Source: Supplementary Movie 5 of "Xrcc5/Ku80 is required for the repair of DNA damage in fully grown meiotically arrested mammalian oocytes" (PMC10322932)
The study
The authors delete Xrcc5, which encodes the DNA end-joining protein Ku80, in mouse oocytes only. They expose fully grown oocytes, arrested in meiotic prophase I (germinal vesicle, GV, stage), to etoposide, a drug that causes DNA double-strand breaks, and compare them with wild-type oocytes.

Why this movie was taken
It is one of a series covering both genotypes and several etoposide doses. This one shows wild-type oocytes, which have Ku80, given 10 µg/ml etoposide for 3 h while held in arrest with IBMX, then released from IBMX and filmed during in vitro maturation. It is a single greyscale bright-field view of a group of isolated oocytes; no fluorescent marker is visible in the frames supplied. Images were taken every 5 min. No clock or scale bar is visible in those frames, and the total duration is not stated for this movie.

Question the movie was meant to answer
After this dose of etoposide and release from arrest, does the appearance of wild-type oocytes change, in what way, and when in each cell?

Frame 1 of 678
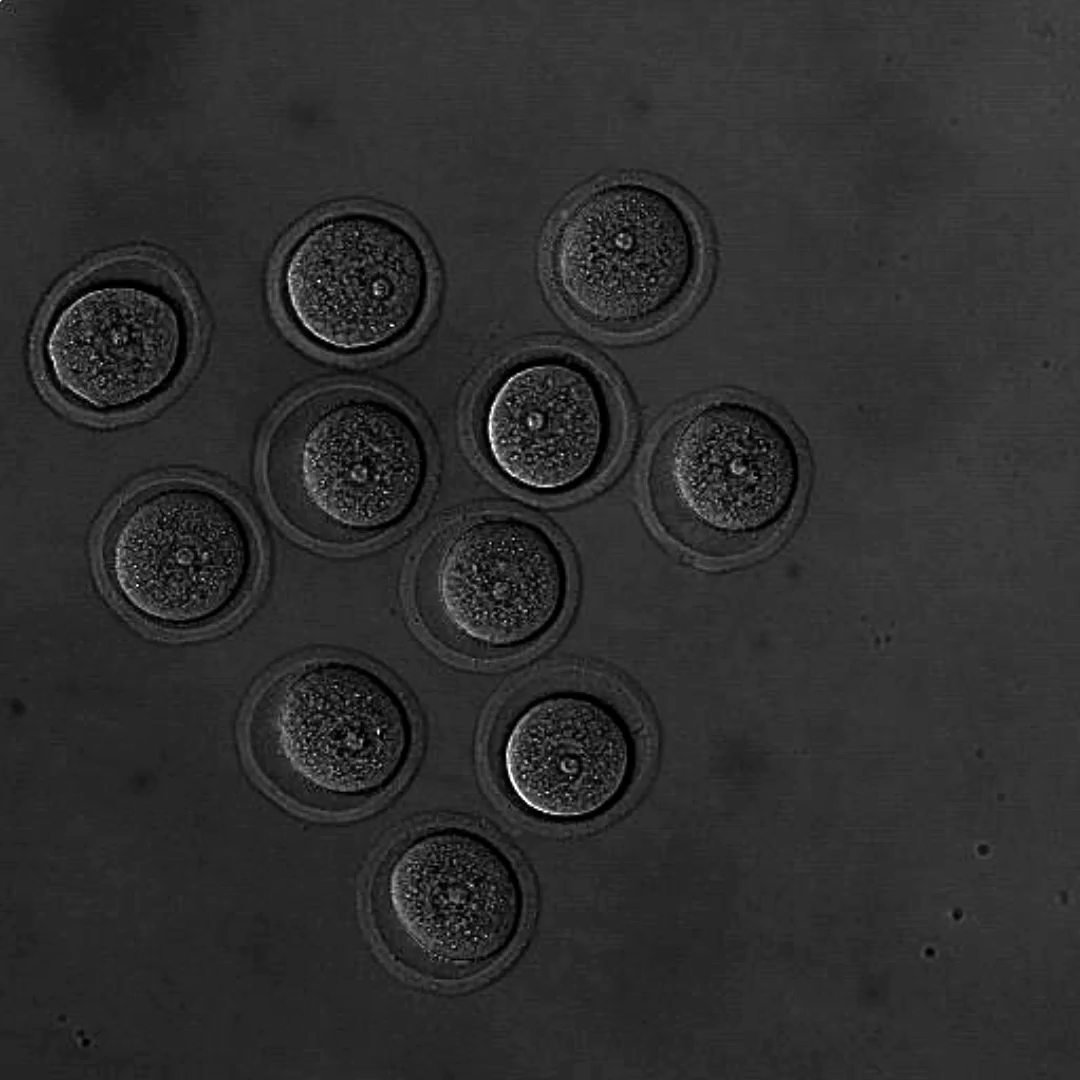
These are eleven fully grown mouse oocytes, stripped of their follicle cells, each a single granular cell inside its glycoprotein coat, the zona pellucida. In the follicle, high cAMP keeps such oocytes in prophase I by holding CDK1–cyclin B inactive; here IBMX did that job by blocking cAMP breakdown. In other work, once it is washed out, CDK1 activates, the germinal vesicle (the large nucleus) breaks down within a few hours, a spindle forms and migrates to the cortex, and the oocyte extrudes a first polar body. Etoposide traps topoisomerase II on cut DNA, leaving double-strand breaks. Ku80 is present here to start end joining, so the movie tests whether these damaged oocytes stay arrested, mature, or degenerate, and when.

For now most oocytes still appear to be in prophase arrest: a round, smooth-edged nucleolus stands out inside the cytoplasm of many, a sign that the germinal vesicle is intact. It is fainter in a few, where focal plane or cell orientation may hide it. No polar body is evident, and the cytoplasm is evenly granular without fragmentation or collapse. Several oocytes sit off-centre in a wide perivitelline space, but their membranes look whole. Any DNA breaks are invisible in bright field, so healthy appearance says nothing yet about damage.

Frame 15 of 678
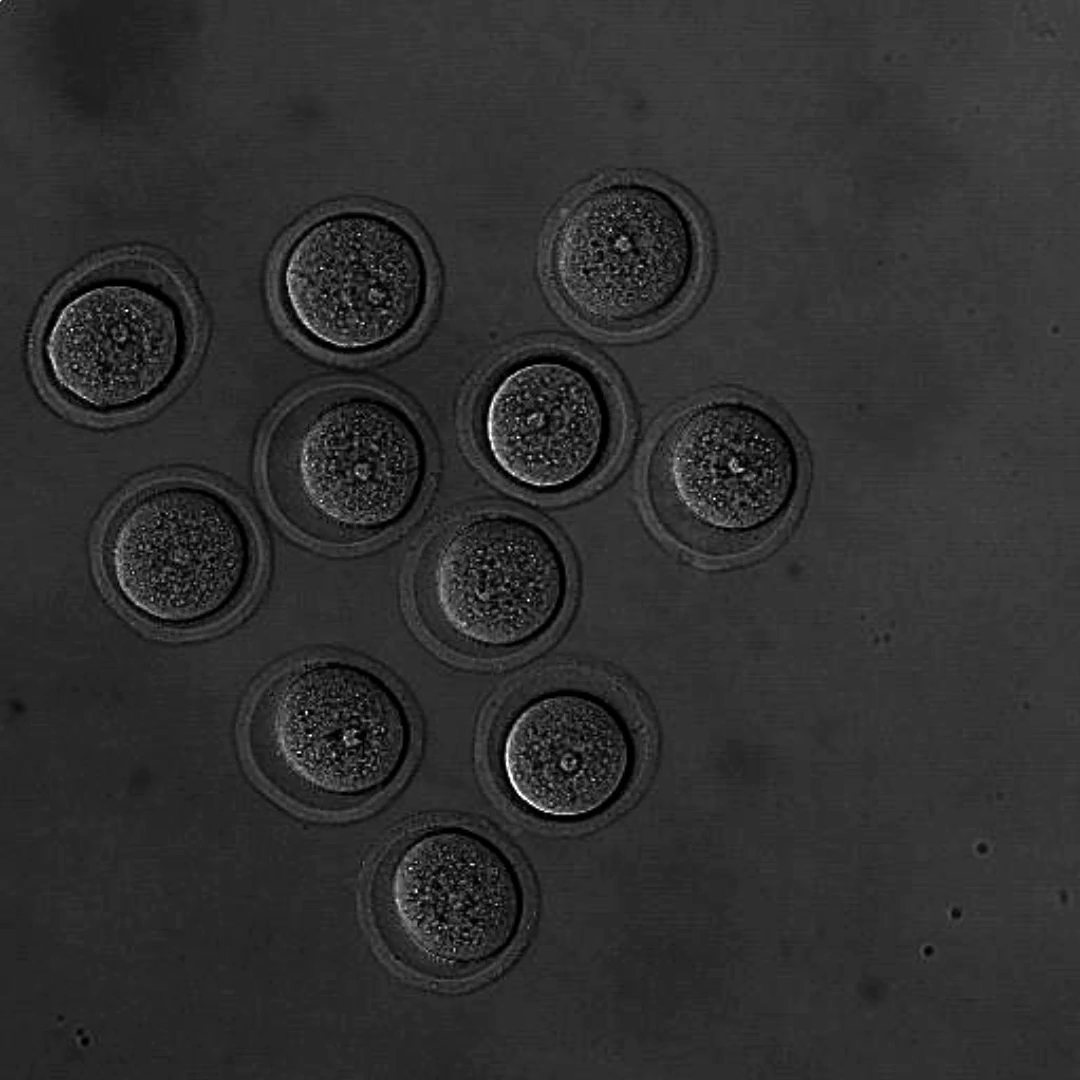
The first oocytes are probably leaving prophase arrest about 20 minutes into filming. The nucleolus of the central oocyte, a clear sphere at the start, has shrunk to a ragged remnant, and the one in the lowest cell is faint. In the oocyte at the group's left edge, below the outermost cell, it has only blurred, so movement of the nucleus or of the focal plane could explain that one. Loss in the central cell fits germinal vesicle breakdown better: as cAMP falls, active CDK1 would dismantle the nuclear lamina and nucleolus.

The cells are not synchronous. The lower-right oocyte and the one left of centre keep a round nucleolus, so they probably still hold an intact germinal vesicle. In other work, untreated mouse oocytes start to break down the nucleus about an hour after release, and etoposide does not block that step (PMC4659839), so an early exit here would fit a weak prophase damage checkpoint. No oocyte has a polar body or is fragmenting.

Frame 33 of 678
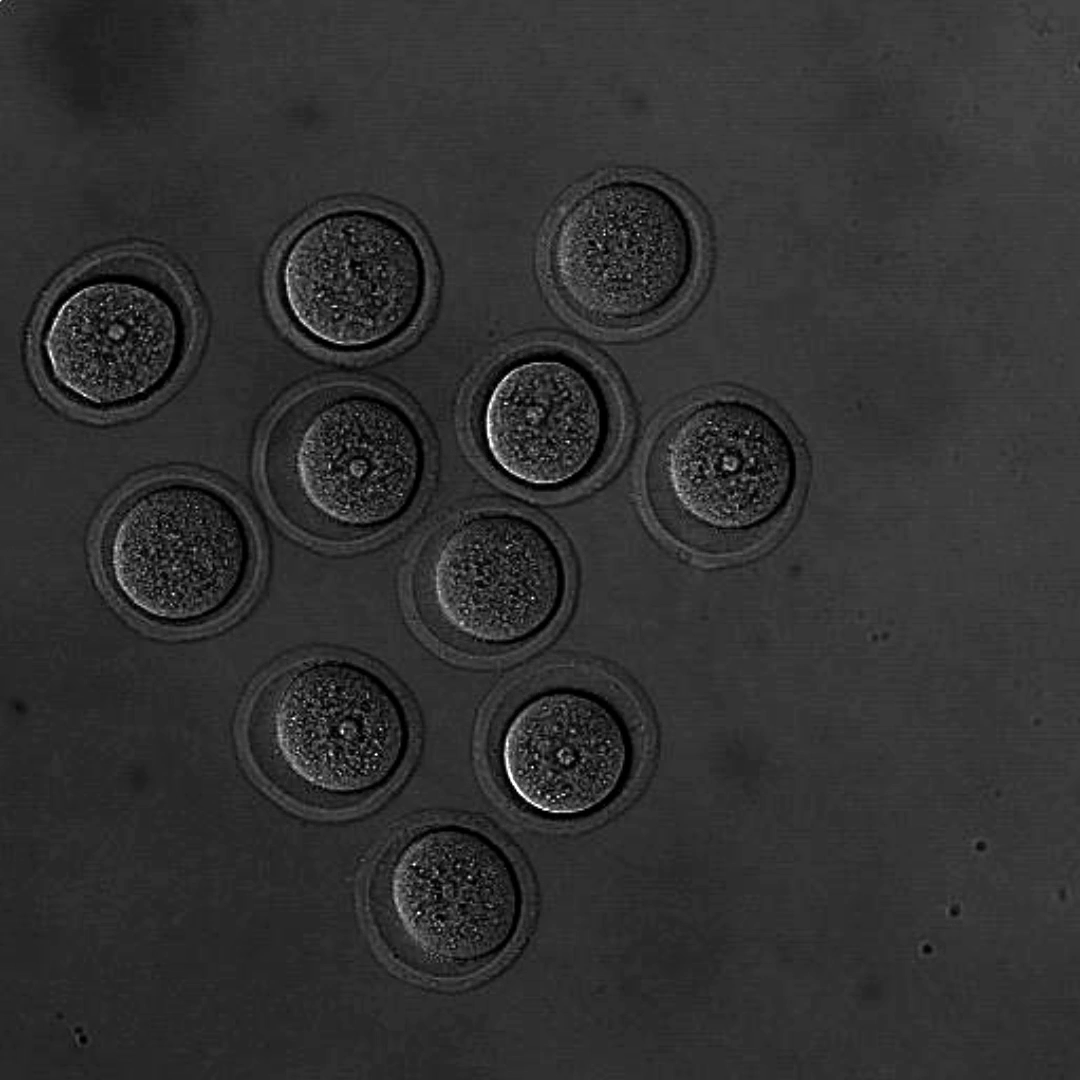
About half of the oocytes have now probably left prophase arrest, while the rest still hold a germinal vesicle about 40 minutes into filming. Five of eleven cells now lack a nucleolus. The central and lowest cells lost theirs first, the two uppermost by about 30 minutes, and the oocyte at the left edge between about 30 and 40 minutes. None of these nucleoli returns within the interval, which fits CDK1-driven nuclear breakdown better than focal drift.

The six nucleolus-bearing oocytes are not late. In this study's untreated wild-type movie, most oocytes still hold a nucleolus at a similar time, so etoposide has imposed no visible brake on prophase exit so far. The spread between cells probably reflects how quickly each one loses cAMP and crosses the CDK1 threshold. No polar body or fragmentation is visible.

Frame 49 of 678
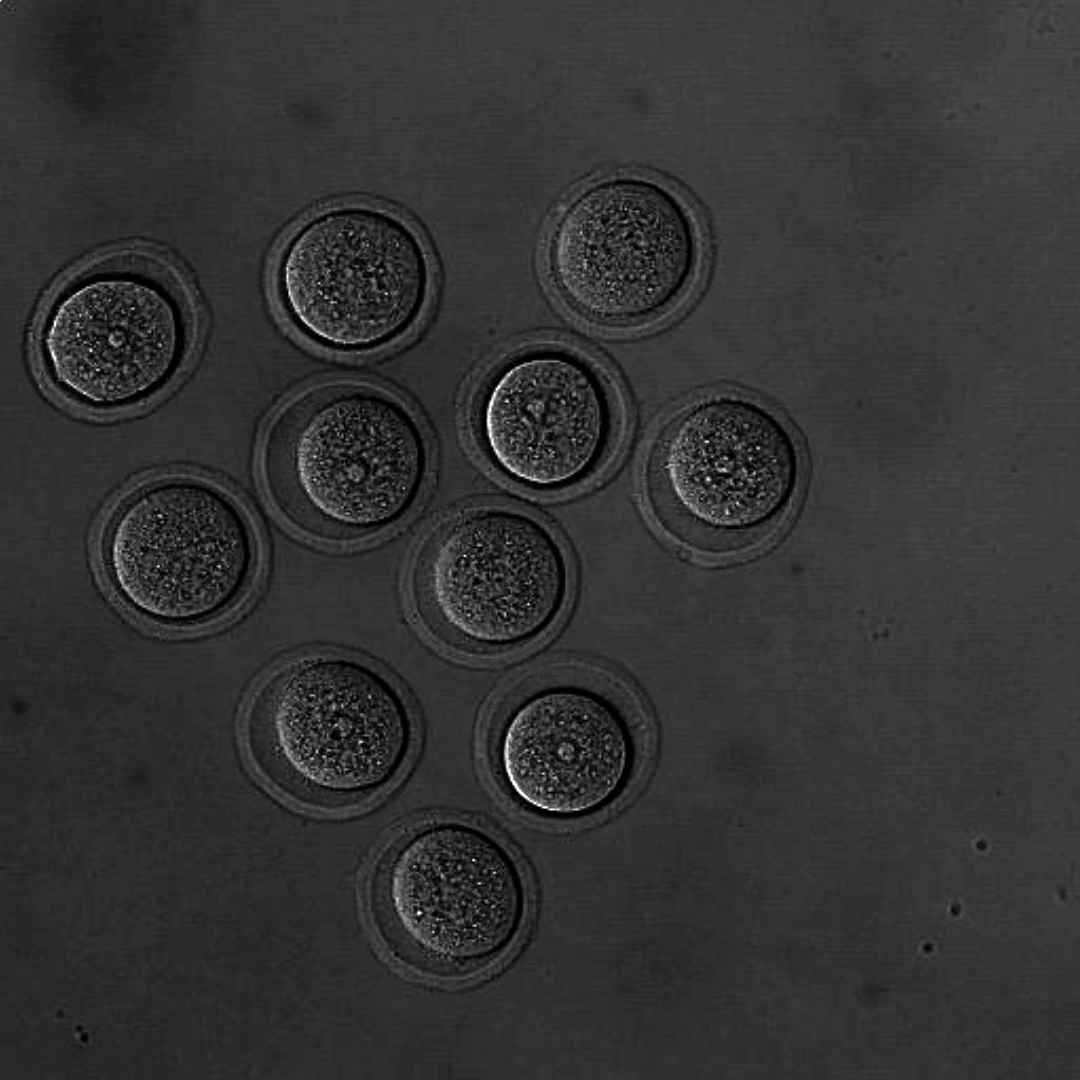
Germinal vesicle breakdown is continuing through the group about one hour into filming. The five oocytes that lost their nucleolus have not regained it over these 20 minutes, which strengthens the case that their nuclei broke down. They are probably condensing chromosomes and starting to gather microtubules, neither of which bright field resolves here. No polar body is visible, and none would be expected for many hours.

Of the six oocytes that still had a nucleolus at 40 minutes, four keep a clear one. In the rightmost oocyte and its upper-left neighbour it has become small or irregular only at the end, after being crisp shortly before, so these two may be the next to break down, although nuclear movement could look the same. In other work nuclear breakdown starts about an hour after release (PMC4659839), and the untreated oocytes of this study are finishing it at about this time. The remaining cells are therefore within normal variation rather than arrested. All eleven stay round and intact.

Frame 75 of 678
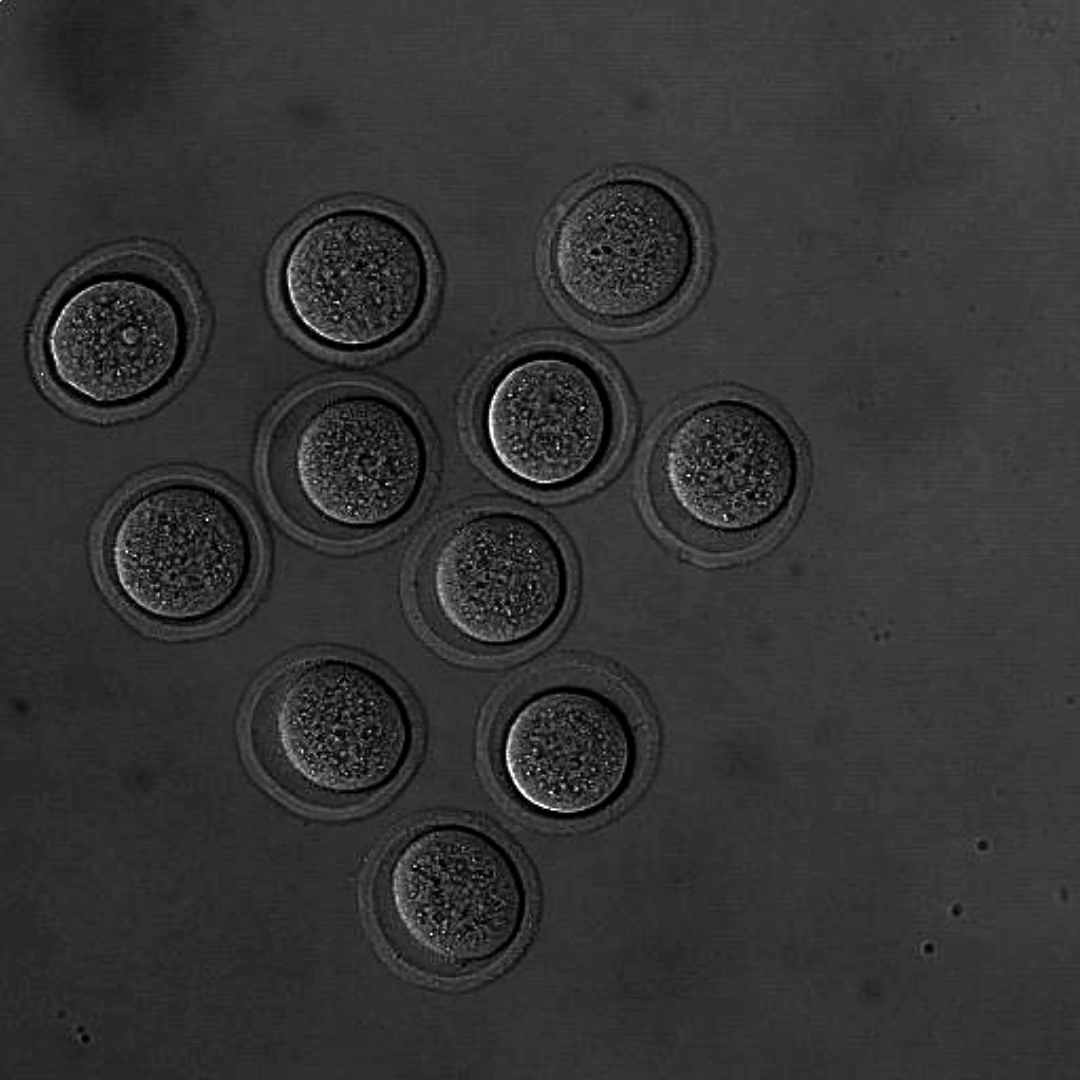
Nearly all the oocytes have now left prophase. Ten of the eleven lack a nucleolus about 90 minutes into filming, and only the outermost left oocyte still shows a crisp one. The losses are staggered over this half hour: the rightmost oocyte and its upper-left neighbour by about 65 minutes, the lower-right and lower-left ones at about 75, and the one left of centre at about 80. None of the lost nucleoli returns, which fits germinal vesicle breakdown better than focus.

CDK1 probably crossed its activation threshold at a slightly different moment in each cell. All the untreated wild-type oocytes of this study have lost their nucleoli by about 75 minutes, so most of these treated cells keep close to normal time and only the outermost one is clearly behind. One straggler could carry more damage or simply be less competent. No polar body is visible, as expected so early, and all eleven oocytes remain round and intact.

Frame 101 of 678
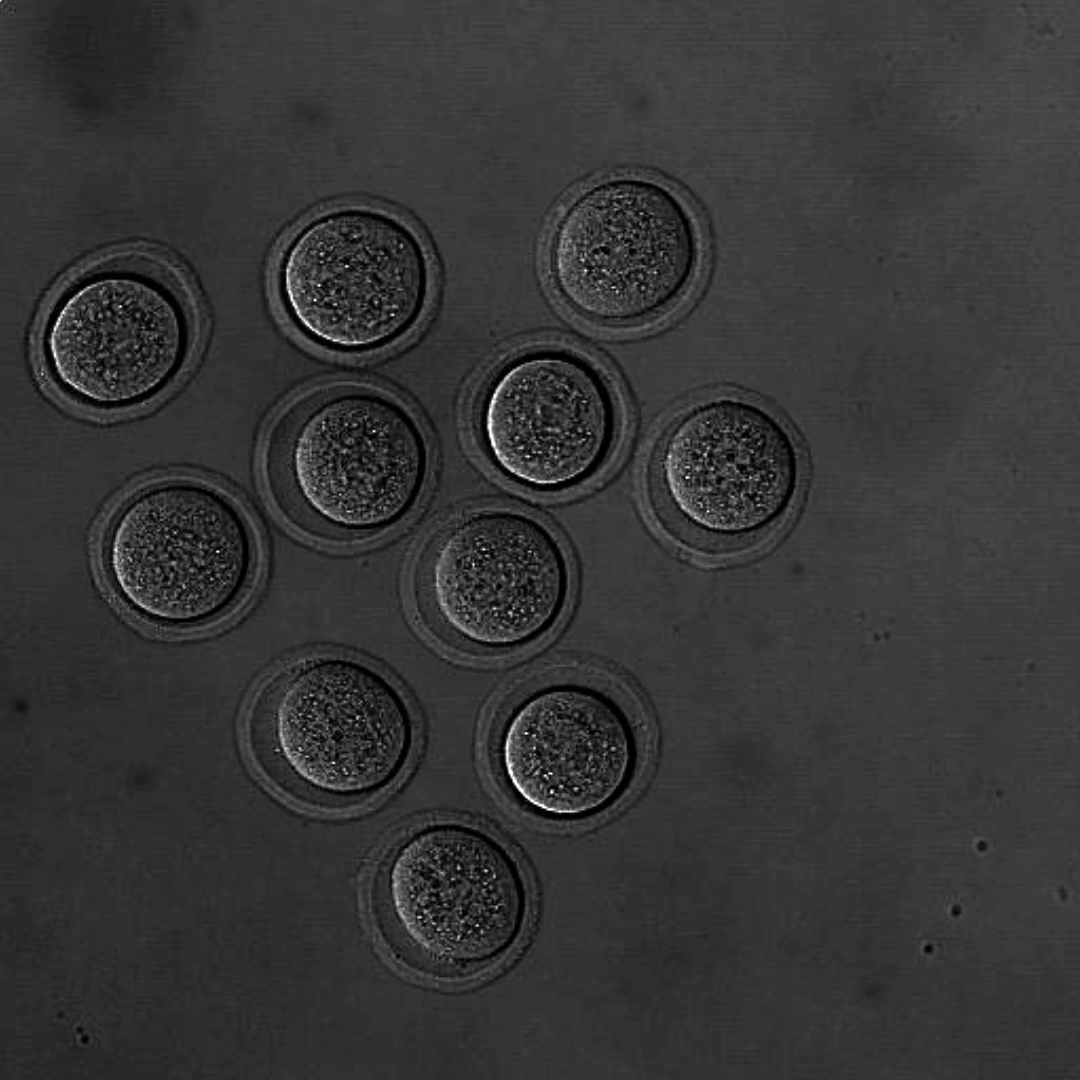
The last oocyte has now left prophase: the outermost left cell loses its nucleolus between about 90 and 100 minutes and does not regain it up to two hours. All eleven have therefore probably broken down their germinal vesicles, spread over roughly 70 minutes. At this dose the double-strand breaks held no Ku80-containing oocyte in prophase, and most cells left on a near-normal schedule. This agrees with work in which etoposide shifted nuclear breakdown by minutes at most (PMC4659839).

Otherwise the group looks quiet. The oocytes stay round and evenly granular, with no polar body, cortical bulge or fragmentation. Even the earliest cells are only about an hour and a half past breakdown, so a polar body is many hours away. They are probably condensing chromosomes and building first meiotic spindles. In other work, DNA damage keeps the spindle assembly checkpoint active and blocks APC/C-driven anaphase (PMC4667640), so the exit from meiosis I is the real test.

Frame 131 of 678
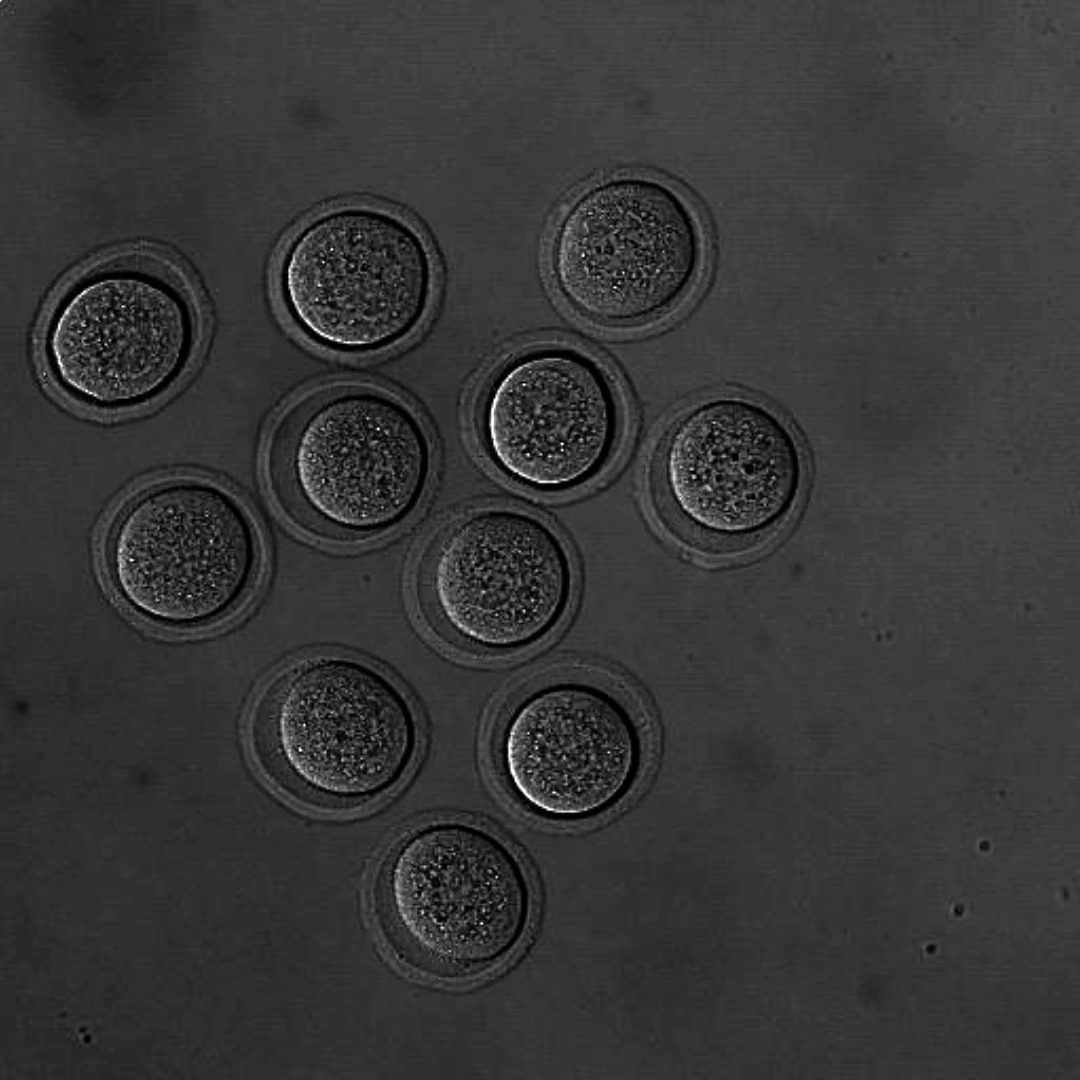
The oocytes are probably building their first meiotic spindles, with no visible change of shape over these 35 minutes. About 155 minutes into filming all eleven stay round and whole, and no nucleolus has returned. None shows a polar body, a cortical bulge or fragmentation.

That absence says nothing yet about damage. The earliest cells are a little over two hours past probable germinal vesicle breakdown and the last only about one, whereas undamaged mouse oocytes normally extrude a polar body about nine hours past it (PMC4667640). At this stage kinetochores would still be unattached and the spindle checkpoint active in any oocyte, so a damage response could not be told from normal prometaphase. The granules remain fairly evenly spread, without a clear sign of where a spindle is forming.

